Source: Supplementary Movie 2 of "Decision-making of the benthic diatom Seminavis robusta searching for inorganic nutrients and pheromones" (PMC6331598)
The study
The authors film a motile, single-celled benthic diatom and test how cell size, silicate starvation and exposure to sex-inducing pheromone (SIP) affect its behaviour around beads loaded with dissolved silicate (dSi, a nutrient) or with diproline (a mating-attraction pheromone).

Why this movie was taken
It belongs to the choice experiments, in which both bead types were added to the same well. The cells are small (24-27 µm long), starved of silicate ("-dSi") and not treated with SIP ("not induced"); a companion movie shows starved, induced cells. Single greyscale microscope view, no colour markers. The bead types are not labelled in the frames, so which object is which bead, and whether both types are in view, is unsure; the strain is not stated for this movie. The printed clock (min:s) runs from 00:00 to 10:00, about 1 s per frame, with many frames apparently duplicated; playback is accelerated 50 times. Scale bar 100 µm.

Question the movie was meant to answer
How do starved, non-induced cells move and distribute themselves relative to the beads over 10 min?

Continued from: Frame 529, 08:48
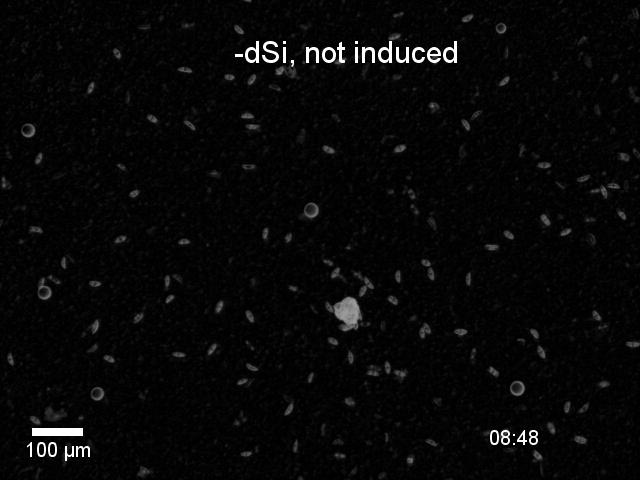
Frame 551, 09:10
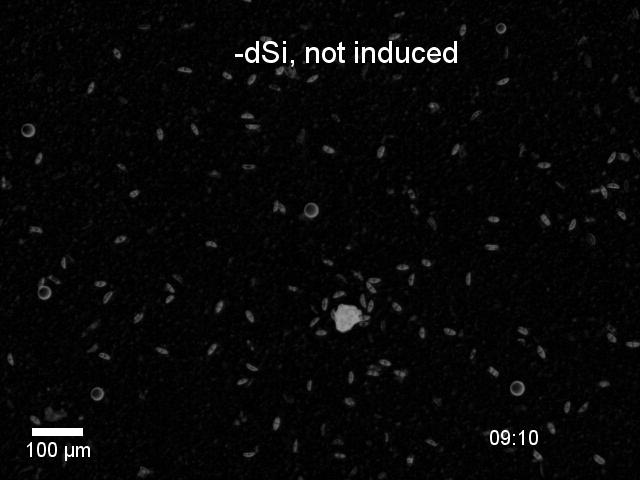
The starved cells keep feeding the halo around the bright mass, probably from beneath it as well as from outside. A tip shows at one flank by 09:00, two cells protrude there by 09:04, and at 09:10 two stand just clear with two more still at the rim. That sequence fits serial passage under or over the mass. After 09:04 the mass shifts some 8 µm away from these cells, so pushing by them is the simplest reading, though hidden pulling remains possible.

On the opposite side, one cell glides about 60 µm round the mass at roughly 2.5 µm/s without touching it, and another follows. Some twelve to fourteen cells now lie within about 100 µm, slightly more than before, and mostly detached. Curving paths, as well as reversals, may therefore keep cells local.

Two gliders converge and touch by 09:10 about 45 µm short of the nearest ring. They may simply have collided, since neither reached the ring. Farther out, a touching pair parts after 09:00, again showing only temporary contact.

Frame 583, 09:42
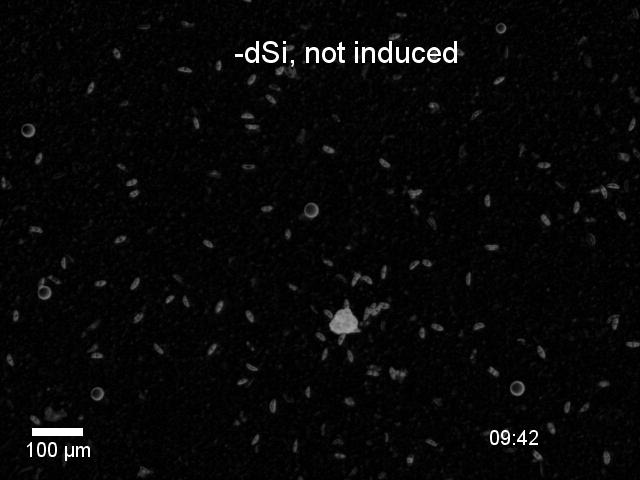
The starved cells maintain a moving halo of about a dozen around the bright mass as arrivals offset departures, so loose retention persists close to the end. The mass stays nearly still until 09:20, when two cells lie together at one flank and another touches the opposite rim. By 09:26 it has shifted about 13 µm toward the pair, which it partly hides; it then moves most of the way back by 09:36. Pulling by the pair, or a push from the opposite cell, could start this. Cells show at the lower rim from 09:26, probably including that pair.

A glider approaches the lower rim at up to 5 µm/s, stops just short where another cell emerges, and backs off, so collision could trigger its reversal. Another joins three or so cells bunched just off the mass by 09:42.

The two gliders near the closest ring part without reaching it, supporting simple collision. Farther out, one glides over 100 µm to resting cells, so encounters need no bead.

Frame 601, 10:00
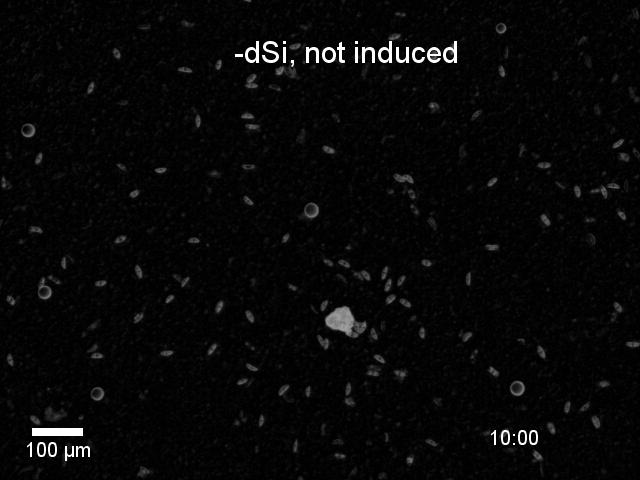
The starved cells end the run in a loose, mobile halo around the bright mass, spread slightly wider than before. The bunch beside it strings out by 09:44. One member slips down along the mass, while others separate and drift outward at about 2 µm/s. Another cell leaves the underside at roughly 3-4 µm/s as a glider comes in from farther out at about 4 µm/s. From 09:48 cells show at the lower rim, probably from beneath, and by 10:00 two or three form a fan there. The mass turns and shifts only about 7 µm.

Few cells lay near the mass at the start; now at least fifteen lie within 130 µm, while individuals come and go. No ring holds a group, so an obstacle alone seems a weaker explanation, although the rings are smaller. Silicate leaking from the mass would fit best, with hungry cells reversing mainly when they run away from it. Earlier work likewise found that S. robusta reaches silicate by keeping its direction longer up the gradient, not by turning toward the source (PMC4742965). Two distant gliders touch at 10:00, with no sign of mating.

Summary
Seminavis robusta glides by raphe-driven traction, and these starved cells search by gliding, turning and backing up. At 00:00 they are scattered, with only about six within 130 µm of the bright mass. Most stay put at any moment, while gliders reach about 2-7 µm/s. Until about 04:06 visits to the mass are brief, yet cells running away from it already tend to reverse and come back. Between 04:00 and 04:30 the number within 130 µm rises from about eight to fourteen. A small contact group at 04:32 soon disperses, but the neighbourhood stays full: around a dozen within 100 µm by 07:22, some briefly bundled on one flank, and at least fifteen within 130 µm at 10:00. Individuals keep coming and going, and some seem to pass beneath the mass, so the halo is a balance of arrivals and departures rather than capture. The mass itself turns and shifts, probably under cell traction. Rings, including those that settle during the run, receive single visitors but never a group.

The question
Starved, non-induced cells keep moving and gradually build a loose halo around one object, the bright mass, while most of the population stays scattered; compare 00:00, 04:06, 08:10 and 10:00. The rings do not gather groups: one visitor stays near the nearest ring from 06:48 until after 07:56, then leaves. The authors' legend for this movie says the cells are attracted to a dSi bead, which must be the mass. Their companion movie of starved, induced cells supports this by showing the reverse: about a dozen cells crowd round a ring, which its legend calls a diproline bead, while a similar bright mass keeps only about four to five neighbours within 130 µm for 10 min. The mass therefore does not hold cells merely as an obstacle, and rings can hold them when cells are primed. Together the movies fit hungry cells favouring silicate over a mating cue they are not primed to follow. One movie per condition, late-landing rings and no unloaded bead here limit that, though unloaded aluminium oxide beads did not attract starved cells in earlier work (PMC4742965).

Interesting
First, cells reverse mainly when they are heading away from the mass. In automatic tracks 60-350 µm from it, 63 reversals come on outward runs and 12 on inward runs, about 1.9 against 0.3 per minute of gliding, and the bias is already there in the first four minutes. Random points in the field and the mass in the companion movie show no such excess. This looks like a biased random walk, matching the longer directional persistence reported up silicate gradients (PMC4742965). I am fairly confident of the bias, less of its trigger; tracking around empty beads with the gradient measured would test it.

Second, the cells probably move the mass. It ends roughly 60 µm from its start, while settled rings and resting cells hold position; its largest swing, about 25 µm by 08:20, also looks like tipping or rolling. Another gliding diatom pushes with hundreds of piconewtons and reverses on collision (PMC10547550). I am fairly confident about traction, less about pushing versus pulling. Labelling mucilage and blocking actin or myosin would test this.

Third, cells seem to pass beneath the mass, vanishing at its rim and emerging elsewhere (03:36-03:50, 06:20-06:56, 09:00-09:10). This could bring them closer to the source and hide part of the group from surface counts. Confidence is moderate, as passage over the top is possible. Confocal imaging of chlorophyll autofluorescence would show where they go.

